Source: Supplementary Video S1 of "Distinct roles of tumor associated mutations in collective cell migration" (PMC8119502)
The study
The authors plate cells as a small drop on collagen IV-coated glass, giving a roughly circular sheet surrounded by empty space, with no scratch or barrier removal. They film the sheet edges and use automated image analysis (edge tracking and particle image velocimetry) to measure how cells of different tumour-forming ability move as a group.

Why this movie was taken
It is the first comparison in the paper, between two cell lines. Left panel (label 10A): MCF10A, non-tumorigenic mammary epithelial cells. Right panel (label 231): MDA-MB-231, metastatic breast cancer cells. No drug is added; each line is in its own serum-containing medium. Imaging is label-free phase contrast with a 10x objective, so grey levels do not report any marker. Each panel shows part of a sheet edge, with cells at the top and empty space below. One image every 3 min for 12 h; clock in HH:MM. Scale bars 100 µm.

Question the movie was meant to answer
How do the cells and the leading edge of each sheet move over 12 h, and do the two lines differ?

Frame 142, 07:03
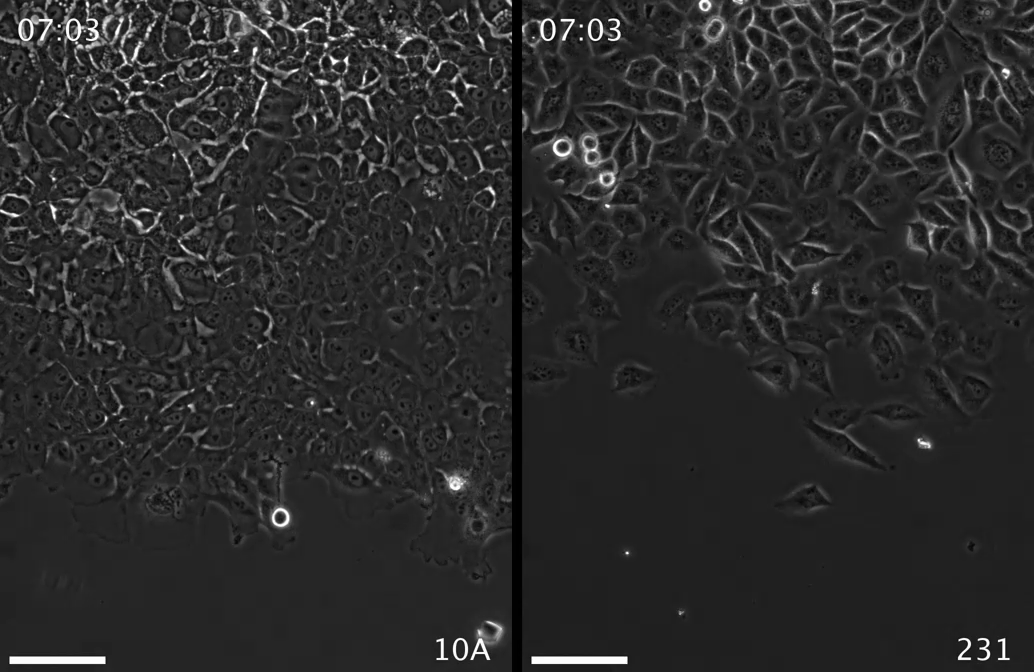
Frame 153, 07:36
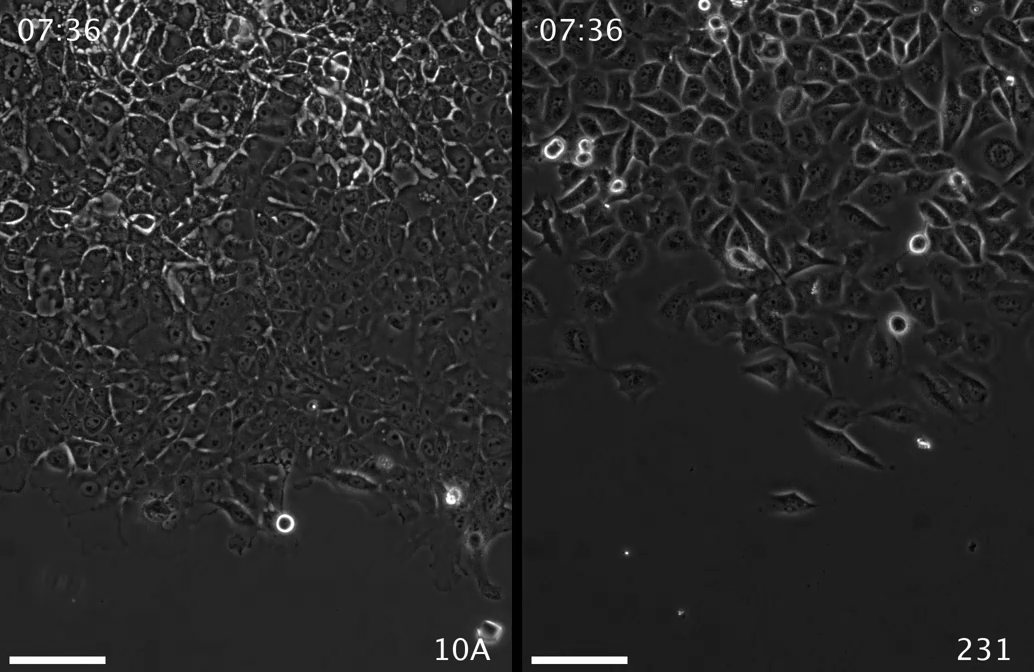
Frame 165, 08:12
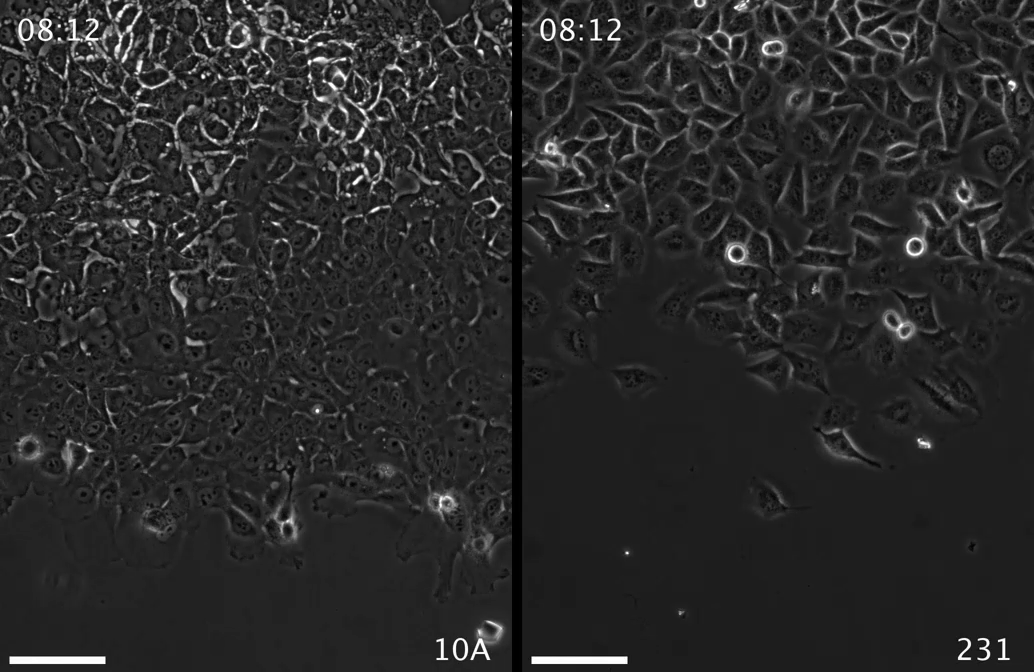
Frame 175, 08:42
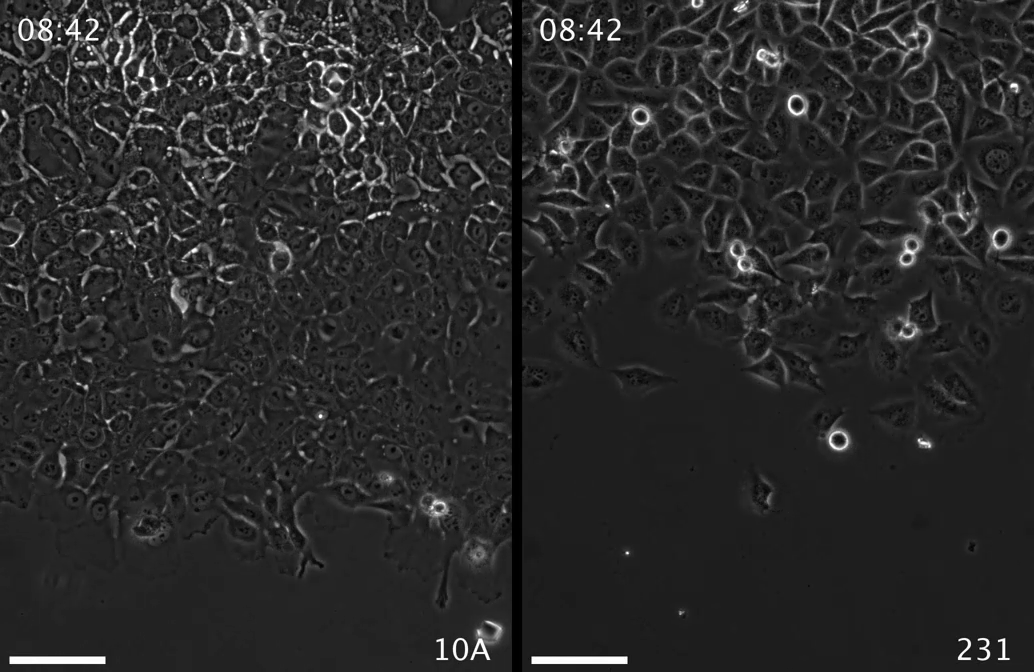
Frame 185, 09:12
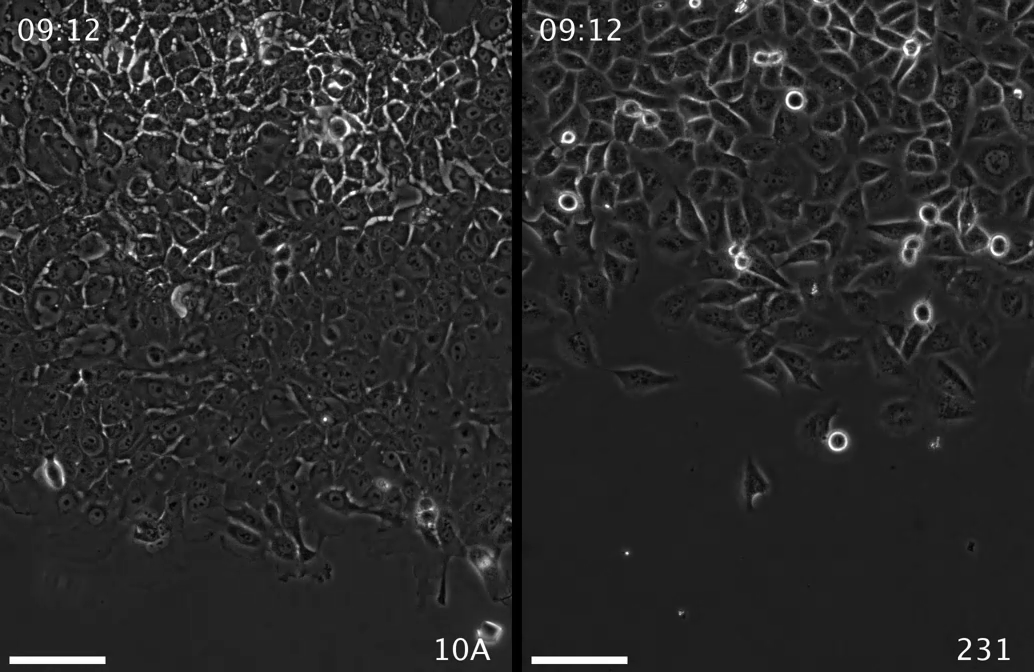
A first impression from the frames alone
Leader position survives the leader's own mitosis and is resumed by its outer daughter. Seen: the stretched leader collapses to a sphere between 06:30 and 06:36, stays tethered, divides by about 08:00, respreads, and the outer daughter sends a forked protrusion by 08:42. The same site is the most advanced tip again by 10:03. Mitotic rounding normally dismantles focal adhesions and front-rear polarity (established), so resumption at the same place suggests that the leading position is stored outside the cell: in retraction fibres, deposited matrix, margin curvature or pull from followers (inference). One case only.

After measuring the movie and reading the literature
Daughter of one dividing leader cell leads again
In one case (1 of 1 leader divisions seen), a finger-like cell at the front of a breast epithelial sheet rounded up, divided along its length, and its outer daughter later led from the same stretch of edge, but another stretch was ahead for about three hours in between, and nothing visible shows that the place was remembered.

First, what is missing. The film holds one division of a stretched leader, so whether leadership is inherited cannot be tested, and no label or perturbation can show where a position might be stored.

Epithelial sheets often advance behind protruding leader cells. A cell entering mitosis rounds up and gives up most of its grip, so what becomes of its place at the front?

In this single case (1 of 1) the event is real. A stretched MCF10A margin cell rounds between 06:30 and 06:36, keeps a rear tether, and divides at about 07:57. Its division axis, 16-20 degrees off vertical, lies within about 10 degrees of its old length. The outer daughter protrudes from 08:24, and the fork at 08:42 is hers, not the flat neighbour's. By 10:03 she carries the foremost tip.

"Survives" is too strong. The site had led for only 11 frames before rounding; a group on the right then led for 64 frames, about 3.2 hours. With six edge settings the right stayed ahead in 48-52 of 52 frames checked. Meanwhile the neighbour's lamella, beneath the round cell, formed the site's own outer edge. The tip at 10:03 is 68 µm beyond the old one.

No store outside the cell is seen. The old foot's signal fell to background for about 100 minutes while the rear tether stayed plain. One prong later came within about 5 pixels of the old foot, some 28 degrees off the division axis. That favours a hidden footprint somewhat, but a longer prong went elsewhere and withdrew.

I still prefer geometry: a long cell divides along its length and leaves one daughter facing free space, where she spreads. A non-leader cell in the second movie did likewise. Yet none of six non-leader MCF10A margin divisions gave a leading daughter, so facing outward is not enough to lead. Chance remains open.

The source paper reports persistent curvature of this edge, but nothing I found in it concerns leader divisions. The nearest known result is in zebrafish neural crest, where the distal daughter keeps the lead; in MCF10A, retraction fibres guide daughters into the mother's footprint. What is left as new is one descriptive example at a free breast epithelial margin. Many leader divisions, with membrane or adhesion labels and the outer footprint cut during rounding, would decide.

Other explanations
1. Retraction-fibre or matrix footprint memory, about 20%. For: lasting prong within about 5 px of the old tip and off the division axis; daughters are known to respread along retraction fibres in MCF10A (PMC7614879). Against: nothing visible there at frames 134-168 while the tether is clear; the second, longer prong went elsewhere; the final tip is 68 µm further out. Fibres below phase and video-compression resolution are not excluded.

2. Site-level selection by follower pull or margin curvature, about 10%. For: site stays ahead of the median edge; paper reports persistent curvature features. Against: lead passed to another site for 3.2 h; no force data.

3. Fork from the flat neighbour, 5% or less: edges are separable at 169-175, though the neighbour supplies the site's outermost edge until about 172.

4. Chance among few protrusive edge cells: cannot be excluded with n=1. At the same margin an earlier prominent cell divided (round at about 47, divided by 62) and its right-hand neighbour, not a daughter, appears to become the leader (by eye).

5. Drift or splice: about 0.

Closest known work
Nearest: PMC9214262 (opened, selected passages). Zebrafish trunk neural crest leaders divide; the distal daughter keeps leader identity, the proximal becomes a follower. Same: outer daughter leads. Differs: in vivo chain, many divisions, asymmetric (leader's distal daughter about 30% bigger).

PMC7614879 (opened, selected passages): in MCF10A, retraction fibres hold a memory of interphase shape and daughters respread into the mother's footprint; Ras breaks this. Same line and same proposed store. Differs: mainly isolated cells, and shape, not leadership.

PMC6131553 (opened, selected passages): HaCaT sheets, divisions oriented relative to migration, asymmetric partitioning. Differs: no free-edge leader.

PMC6110746 (abstract; word search for division, mitosis, proliferation, no match): followers elect leaders. Differs: not about division.

Left as new: one descriptive case at a free MCF10A margin. My searches covered titles and abstracts of open papers only.

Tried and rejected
Tests the claim needs that could not be run here: many leader divisions scored against neighbours; removal of tether or fibres; adhesion, matrix or membrane labels.

Run: drift and duplicates, rejected. Edge thresholds, lead loss holds in 48-52 of 52 frames. Fork from flat neighbour, rejected for the fork, accepted for the interim site edge. Visible outer fibre, none, with the rear tether as positive control. My earlier statement that the old foot lay straight ahead of the daughter was wrong: 47 deg against a 16-20 deg axis.

Other margin divisions followed by eye (not blinded, not exhaustive): main MCF10A, near (183,450), (245,436), (385,386), 0 of 3 led; Video 2 MCF10A, near (220,195), (176,245), (57,225), 0 of 3 led; MDA-MB-231 front cell, round at about 168, divided by 193, daughters stayed put, 0 of 1 clearly led. None of the MCF10A ones was a stretched leader, so these are weak controls. PTEN-/- sampled at 16 frames, no clear margin leader division; KRas panels not scored.

